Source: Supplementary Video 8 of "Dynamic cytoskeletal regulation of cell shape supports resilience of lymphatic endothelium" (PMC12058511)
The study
The authors examine how lymphatic capillary endothelial cells control their shape, overlaps and junctions, using mouse ear skin, computer modelling and cultured human cells, and test the role of the Rho GTPase CDC42.

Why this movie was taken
It tests local activation of CDC42 by light. Primary human dermal lymphatic endothelial cells in a monolayer express a membrane-anchored light-sensitive tag (Lck-mTurquoise2-iLID) and a recruitable CDC42 activator, SspB-HaloTag-ITSN1(DHPH), which 488-nm light draws to the membrane. The purple-to-yellow colour scale appears to be the dye-labelled ITSN1 (brighter is more signal); white/grey appears to be VE-cadherin, a junction protein labelled with a non-blocking antibody. A cyan-blue bar at upper right marks when light is on. The white arrowhead follows a cell edge and the grey one the VE-cadherin border. Single panel, a higher magnification of Video 7; confocal, 2.59 s per frame, 1 min 23 s in total, no printed clock. Scale bar 5 µm.

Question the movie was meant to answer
Does local CDC42 activation change the cell edge relative to the VE-cadherin junction, and if so where and when?

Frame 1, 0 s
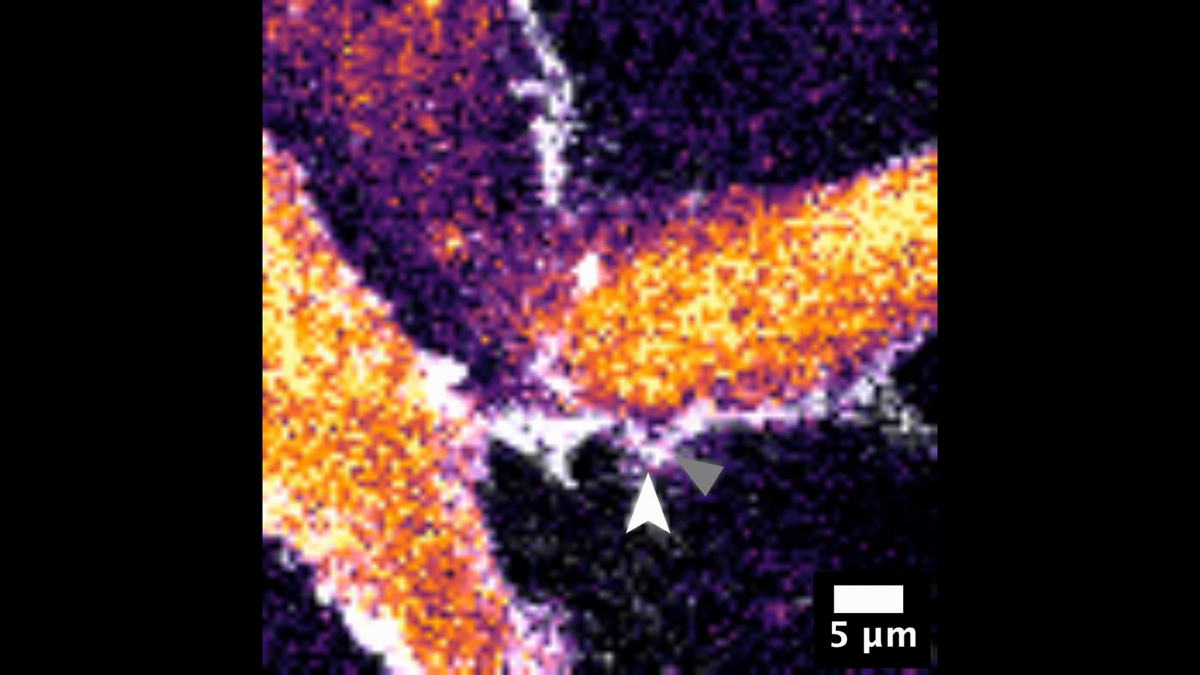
Lymphatic endothelial cells form a monolayer in which VE-cadherin on one cell binds VE-cadherin on the next, while actin behind the membrane pushes and pulls each cell's edge. The edge and the junction need not coincide: a cell can slide a thin flap past the VE-cadherin line and overlap its neighbour. CDC42 is known from other work to drive actin assembly through effectors such as N-WASP and Arp2/3. Here 488-nm light should uncage iLID at the membrane, which captures SspB-ITSN1, whose DHPH domain loads CDC42 with GTP. The test is whether the edge then advances and whether VE-cadherin moves with it.

The cells are now in the dark state, as no light bar is shown. Two cells express abundant ITSN1, a third expresses little, and their neighbours show almost none, so a flap from a bright cell should stand out over a dark one. ITSN1 fills the cell bodies and fades toward the margins, as expected for a cytosolic protein where the cell thins, with no membrane enrichment. VE-cadherin forms uneven, patchy borders, with a broad patch where several cells meet. At the marked site, edge and junction nearly coincide, with at most a sliver of ITSN1 signal beyond VE-cadherin.

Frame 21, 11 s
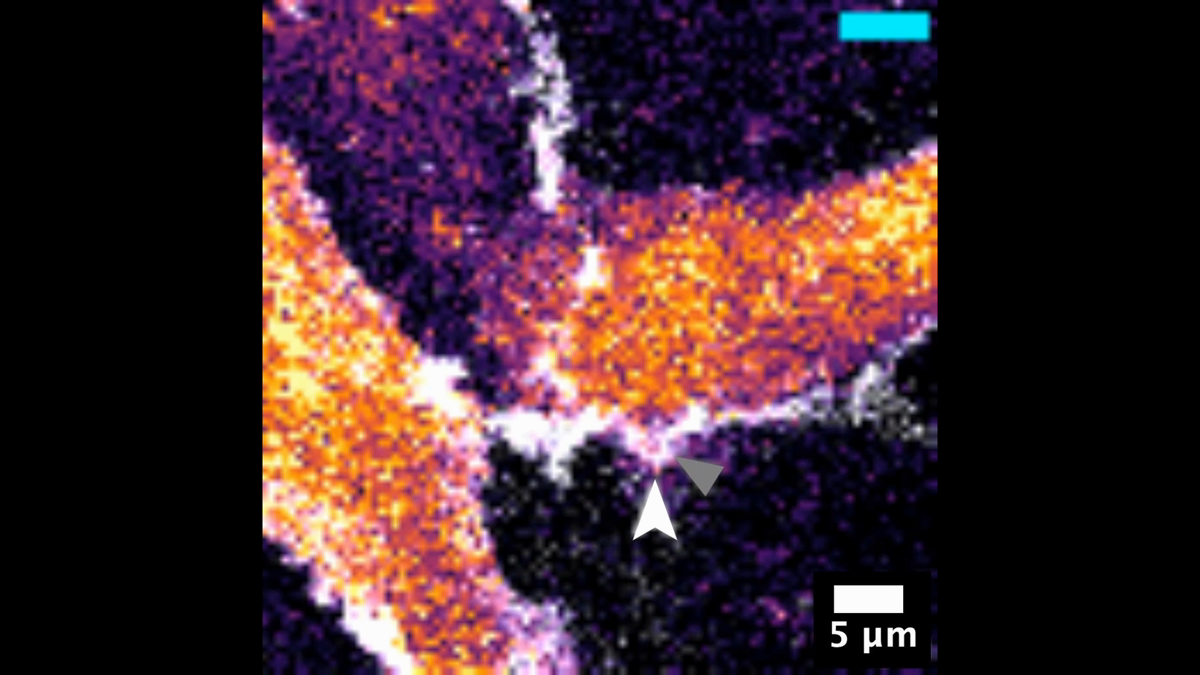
Light has come on, and the central bright cell is moving its ITSN1 from cytosol to membrane. By the first lit frame, at 8 s, signal over the thick cell body falls slightly, while the thin margin on its upper side, already faintly outlined in the dark, brightens by about half. Bleaching would dim both, so this flattening fits ITSN1 leaving a pool that scales with cell thickness and binding iLID. In HeLa cells that pairing has a half-time of about 5 s (PMC10393062).

Only part of this cell is lit. In the wider view of the same recording (Video 7), the light rectangle covers its end nearest the arrowheads, the whole of the other bright cell and the adjoining neighbours, but leaves the arm unlit. Just beyond the rectangle's edge, ITSN1 in the arm has already dropped by about a sixth, so the lit membrane probably captures protein diffusing in from there. The other bright cell responds too: in the wider view it loses ITSN1 around its nucleus.

CDC42 is probably being loaded with GTP now, but actin has had little time to respond. At the white arrowhead, faint ITSN1 signal reaches about half to one micrometre farther over the dark neighbour, an advance close to the noise. VE-cadherin keeps its position, so recruitment has not visibly disturbed the junction.

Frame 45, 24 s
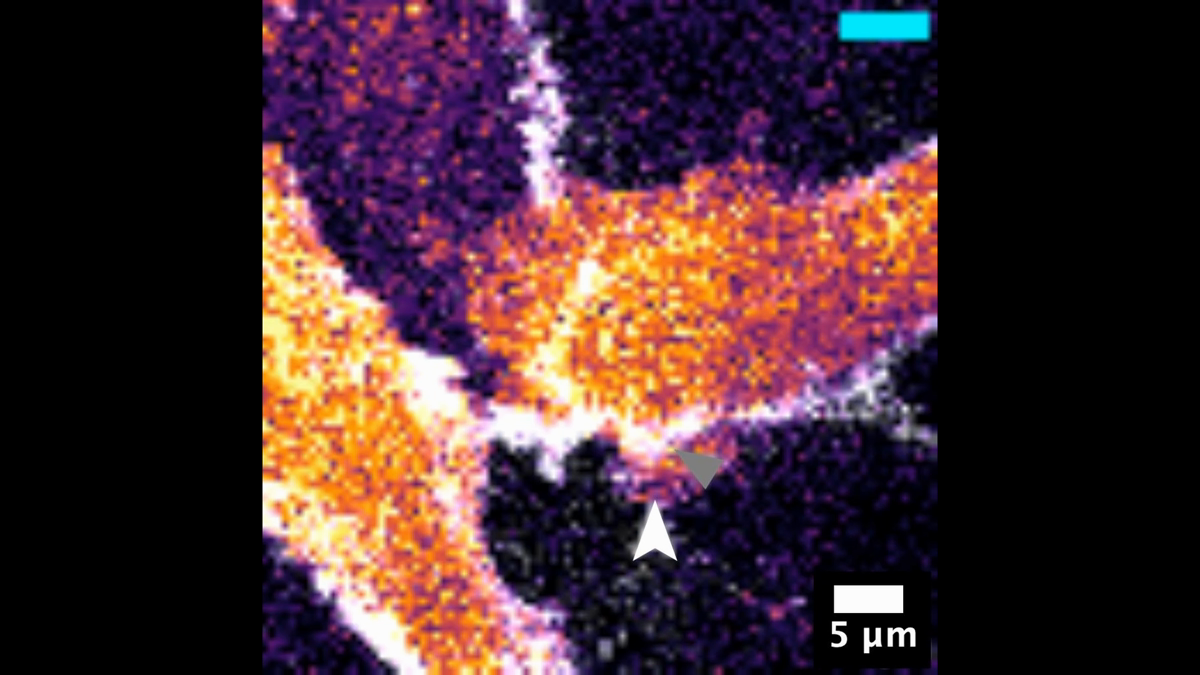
The central cell is now pushing its edge past VE-cadherin, forming a flap that overlaps its dark neighbour. The edge gained most of its distance by about 13 to 17 s, then slowed while the flap filled with ITSN1. It now extends roughly 4 µm beyond the junction. VE-cadherin at this site stays within about 0.2 µm of its starting place, so the membrane slides past the adhesion rather than dragging it along. Actin assembly downstream of CDC42 probably drives this, though actin is not labelled.

The upper margin has also moved out by about 1.5 to 2 µm since the light came on, and a faint sheet already lying beyond VE-cadherin over the low-expressing neighbour brightens strongly. Filling alone could reflect recruitment into existing membrane, but the displaced edges show growth. Growth stays with the light: the margins of the unlit arm do not move measurably. The arm does lose ITSN1, by about a quarter just past the light's edge and less farther along, as expected if lit membrane captures activator from a shared cytosolic pool. One junction does shift: VE-cadherin between the low-expressing cell and the dark cell above has moved about 0.7 µm in the direction the sheet is growing.

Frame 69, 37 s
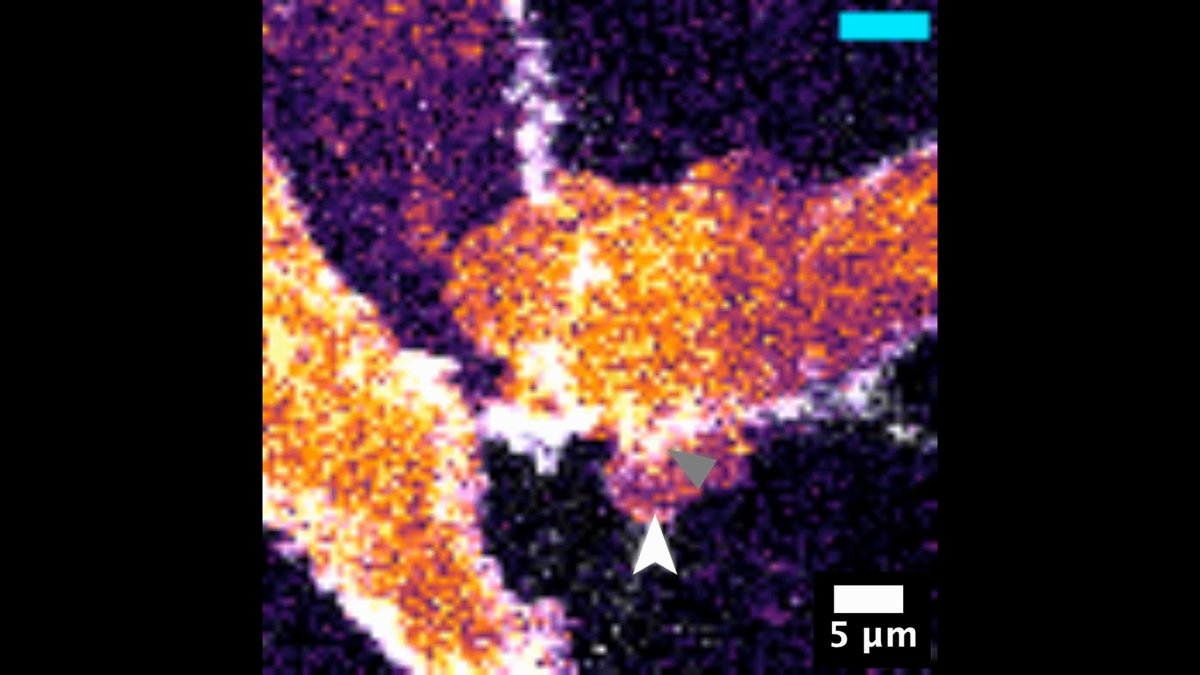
The central cell is still extending its overlap, but more slowly. The flap past VE-cadherin creeps forward by only about 1 µm, with little gain after 34 s, while it spreads sideways along the junction and keeps filling with ITSN1. After the earlier burst, this could mean that actin assembly is being opposed by membrane tension or resistance from the neighbour, or that active CDC42 is nearing a steady level; the movie cannot separate these.

Growth is not confined to the arrowhead. The sheet over the low-expressing neighbour advances about another micrometre, several micrometres beyond its VE-cadherin line, and the upper margin bulges slightly farther. VE-cadherin beneath the flap and the sheet has moved by 0.3 µm or less since the start, so these adhesions are neither dragged along nor visibly dismantled. Borders farther to that side do creep: VE-cadherin between the low-expressing cell and the dark cell above, and at the corner where it meets the other bright cell, has shifted about 1 µm in the direction of the sheet's advance. The monolayer outside the light has shifted only about 0.1 µm, so this is not general drift. ITSN1 thins further along the unlit arm. Unlit cells keep their signal over the same time, so bleaching is not the reason and the lit end is probably still drawing on the arm.

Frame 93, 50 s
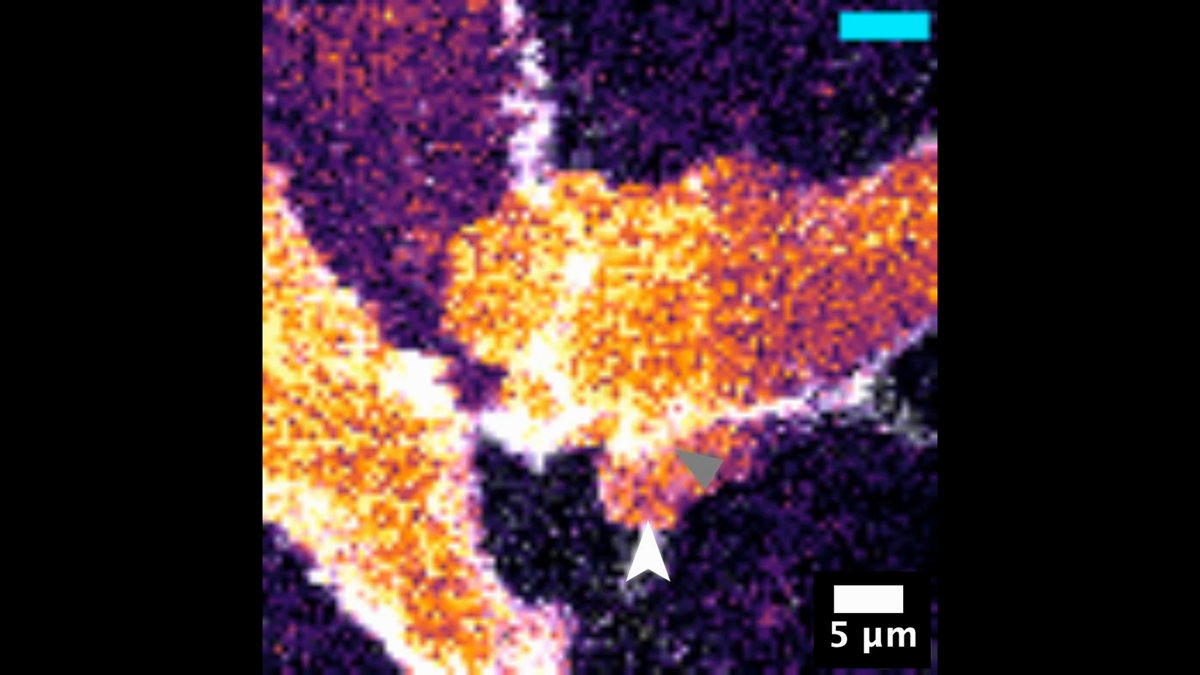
The central cell's overlap has slowed to a creep, yet the flap continues to fill with ITSN1. The flap's tip gains only about half a micrometre, and the sheet over the low-expressing neighbour about the same, while ITSN1 in the flap rises by nearly half. Recruitment and edge growth have therefore separated: activator still accumulates in membrane that no longer advances much. Actin assembly is probably now balanced by membrane tension, retrograde flow or resistance from the neighbour, so a shortage of recruited ITSN1 is a less likely limit. Toward the end of this interval a thin rim of ITSN1 begins to show beyond the VE-cadherin-rich patch beside the flap, perhaps the start of growth at another site.

The lit end is still acting as a sink. ITSN1 just past the light's edge has levelled off at about three quarters of its starting signal, where supply from the arm and capture by lit membrane may balance. The other bright cell's thin tip also brightens, which is expected because that cell is fully lit too. VE-cadherin borders remain continuous. The line beneath the flap holds its place, while the border between the low-expressing cell and the dark cell above has now moved about 1.3 µm; strong ITSN1 signal at the flap's base obscures any fine rearrangement there.

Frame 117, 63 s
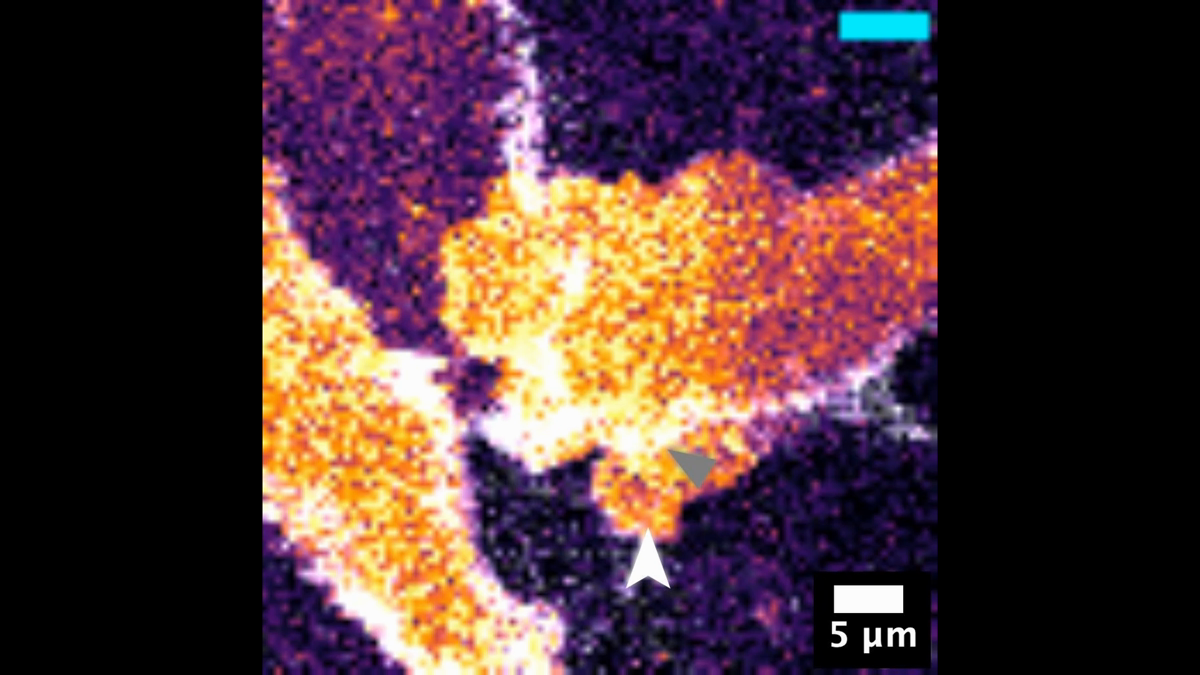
The central cell is opening a second small overlap beside the first. Next to the flap, its margin fills the notch beside the VE-cadherin-rich patch and pushes past it by roughly 1 µm over this interval, so growth persists locally although the first flap has slowed. That patch shifts by only a few tenths of a micrometre while the membrane grows past it. Protrusion probably starts where local actin assembly, membrane tension or neighbour resistance permits, since the light has been on throughout.

The first flap's tip has moved about half to one micrometre beyond its 50 s position. The monolayer outside the light has shifted by far less, so this is slow growth rather than drift. Its ITSN1 rises only a little more, with a brief peak at 60 to 62 s not much larger than the frame-to-frame scatter, so filling is approaching a plateau. Diffusion into so small a flap should take seconds, so the long rise before this probably reflected continued capture by iLID, a thickening flap, or both. The sheet over the low-expressing neighbour advances by at most about 0.3 µm. VE-cadherin stays continuous beneath the overlaps, which are being maintained without visible loss of the junction.

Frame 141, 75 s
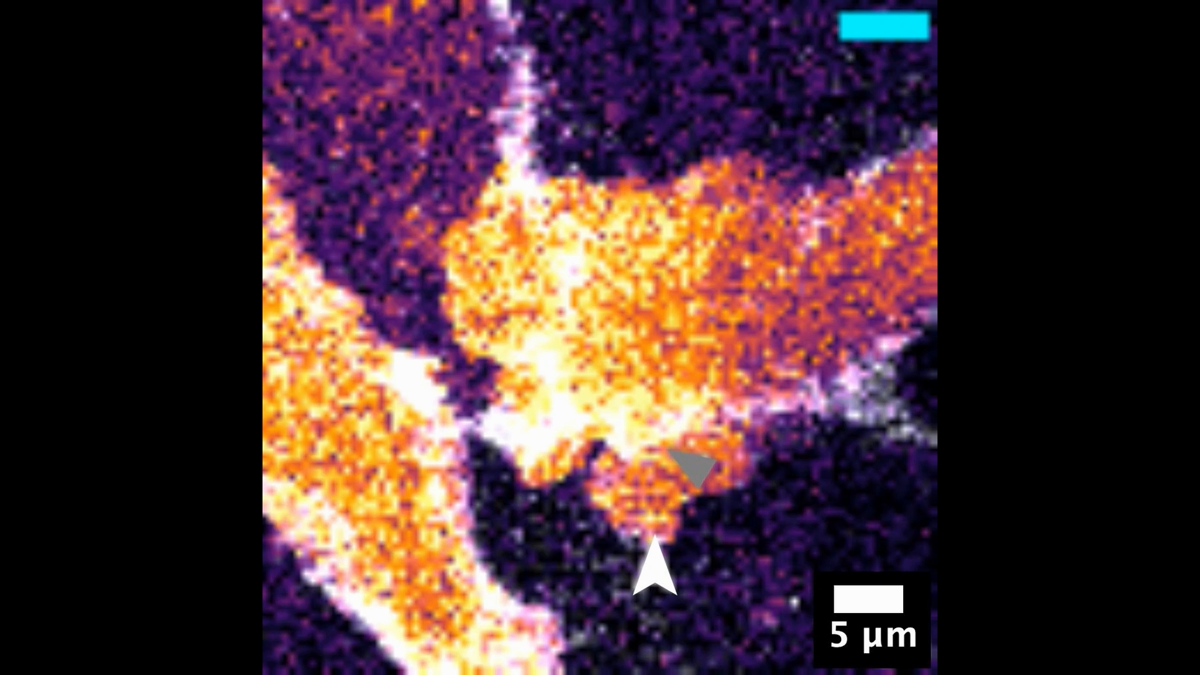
The central cell keeps enlarging its second overlap, so its response to active CDC42 has not ended even though the first flap now barely moves. The rounded lobe beside the notch gains nearly another micrometre and its area grows by more than half, spreading past the VE-cadherin-rich patch while that patch stays in place. Neighbouring stretches of one margin, under the same light, therefore protrude at different times and speeds, which points to local limits such as actin supply, membrane tension or neighbour resistance rather than to the light alone.

The first flap gains at most about half a micrometre at its tip, close to the noise, and its ITSN1 signal fluctuates around a plateau without the flap withdrawing. Recruitment there has probably come near balance with release, since iLID lets go of SspB within tens of seconds once it is not re-excited (half-time about 20 s in HeLa cells, PMC10393062). The sheet over the low-expressing neighbour holds still. VE-cadherin remains continuous near its old line beneath the flap, and its fluctuating texture along the arm shows no clear remodelling. The border between the low-expressing cell and the dark cell above continues its slow shift, now about 2 µm from where it began.

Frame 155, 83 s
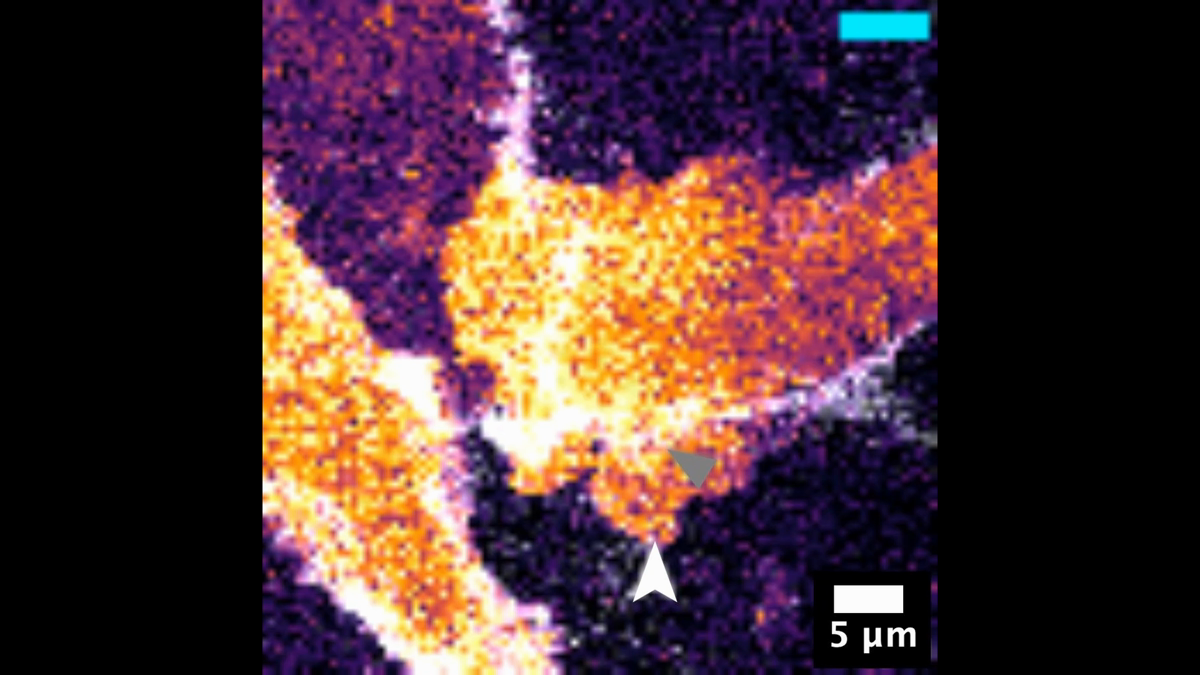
The central cell is broadening its overlap at the base rather than driving the first flap farther over the dark neighbour. The newer lobe gains about another half to one micrometre, and the notch separating it from the first flap narrows until ITSN1 signal nearly bridges it at 80 to 83 s. This suggests that the two protrusions are joining into one sheet, probably by continued actin assembly along the margin between them, though two frames cannot establish fusion. The first flap's tip gains half a micrometre or less and shows no withdrawal.

VE-cadherin stays continuous behind both protrusions, and at the marked site it is only about 0.3 µm from where it began. The border between the low-expressing cell and the dark cell above has moved about 2.3 µm, so not every junction in the lit area is fixed.

Local activation was therefore followed by edge growth within seconds while the marked junction stayed in place, producing an overlap that persists while light stays on. In the wider view the other bright cells inside the light also spread, along borders mostly outside this field, while a bright cell just outside the light keeps its area, which supports light as the trigger. Whether the overlap needs continued CDC42 activity remains untested, because the light never goes off.

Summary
Lymphatic endothelial cells hold one another through VE-cadherin, while the membrane edge can slide past that adhesion and overlap a neighbour. Light recruits ITSN1 to membrane iLID, where it should load CDC42 with GTP and, probably through Arp2/3-driven actin, push the edge out. The light rectangle (seen in Video 7) covers one end of the central cell, all of the other bright cell and the adjoining neighbours, but not the central cell's arm.

Before light, the central cell's edge nearly matched VE-cadherin at the marked site. From the first lit frame, at 8 s, ITSN1 filled the thin margins and fell in the unlit arm. The flap advanced fastest at first, about 2 µm by 24 s, while the upper margin moved out and a sheet over the low-expressing neighbour filled and grew. By 50 s the marked edge had gained almost 4 µm and by 83 s about 5 µm. ITSN1 in the flap rose to a plateau by about 60 s. A second lobe appeared beside the first from about 47 to 50 s and kept growing. VE-cadherin stayed continuous behind the advancing flap.

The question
The movie answers this largely. The edge separates from the junction: at 0 s they almost coincide, at 24 s the flap lies about 4 µm beyond VE-cadherin, and by 83 s more than 6 µm, while VE-cadherin there moves only about 0.3 µm. Growth starts within seconds of light, at the marked site, the upper margin and the sheet, with the new lobe from about 50 s.

Light as the trigger is well supported. Within one cell, the lit end spreads while the unlit arm's margins stay still. In the wider view, two other bright cells inside the rectangle gain roughly 15 to 25% in ITSN1-covered area, part of which may be filling of thin margins, while a bright cell just outside changes by about 1%. That CDC42 is the cause is less certain from this movie: the dark baseline is three frames, and there is no recruitment-dead control, CDC42 activity sensor or light-off period. In blood endothelial cells the same ITSN1 tool increased overlap without a striking change in VE-cadherin (PMC10393062).

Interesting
First, a faint sheet already crossed VE-cadherin before light, then brightened and widened. CDC42 may enlarge existing overlaps as well as start new ones. I am moderately sure, since recruitment also makes thin membrane easier to see. A separate membrane marker and differently labelled neighbours would test this.

Second, growth of the first flap slows while ITSN1 accumulates, yet a new lobe opens under constant light. The lit end also draws activator from the unlit arm, whose signal falls by about a quarter near the light's edge. Tension, neighbour resistance or actin supply may limit each site. The timing is fairly secure, the mechanism a guess. Image actin and a CDC42 sensor together, and alter tension or inhibit Arp2/3.

Third, not all VE-cadherin stayed fixed. The border between the low-expressing cell and the dark cell above shifts steadily by about 2.3 µm after light, and the other bright cell's border by 1 to 1.8 µm, both in the direction the sheet advances. The typical shift outside the light is about 0.2 µm, so this is not stage drift. Spreading cells may be pulling on or pushing their neighbours' junctions. I am unsure, because some unlit borders also wander by more than 1 µm. Unlit controls and traction or junction-tension measurements would test it.

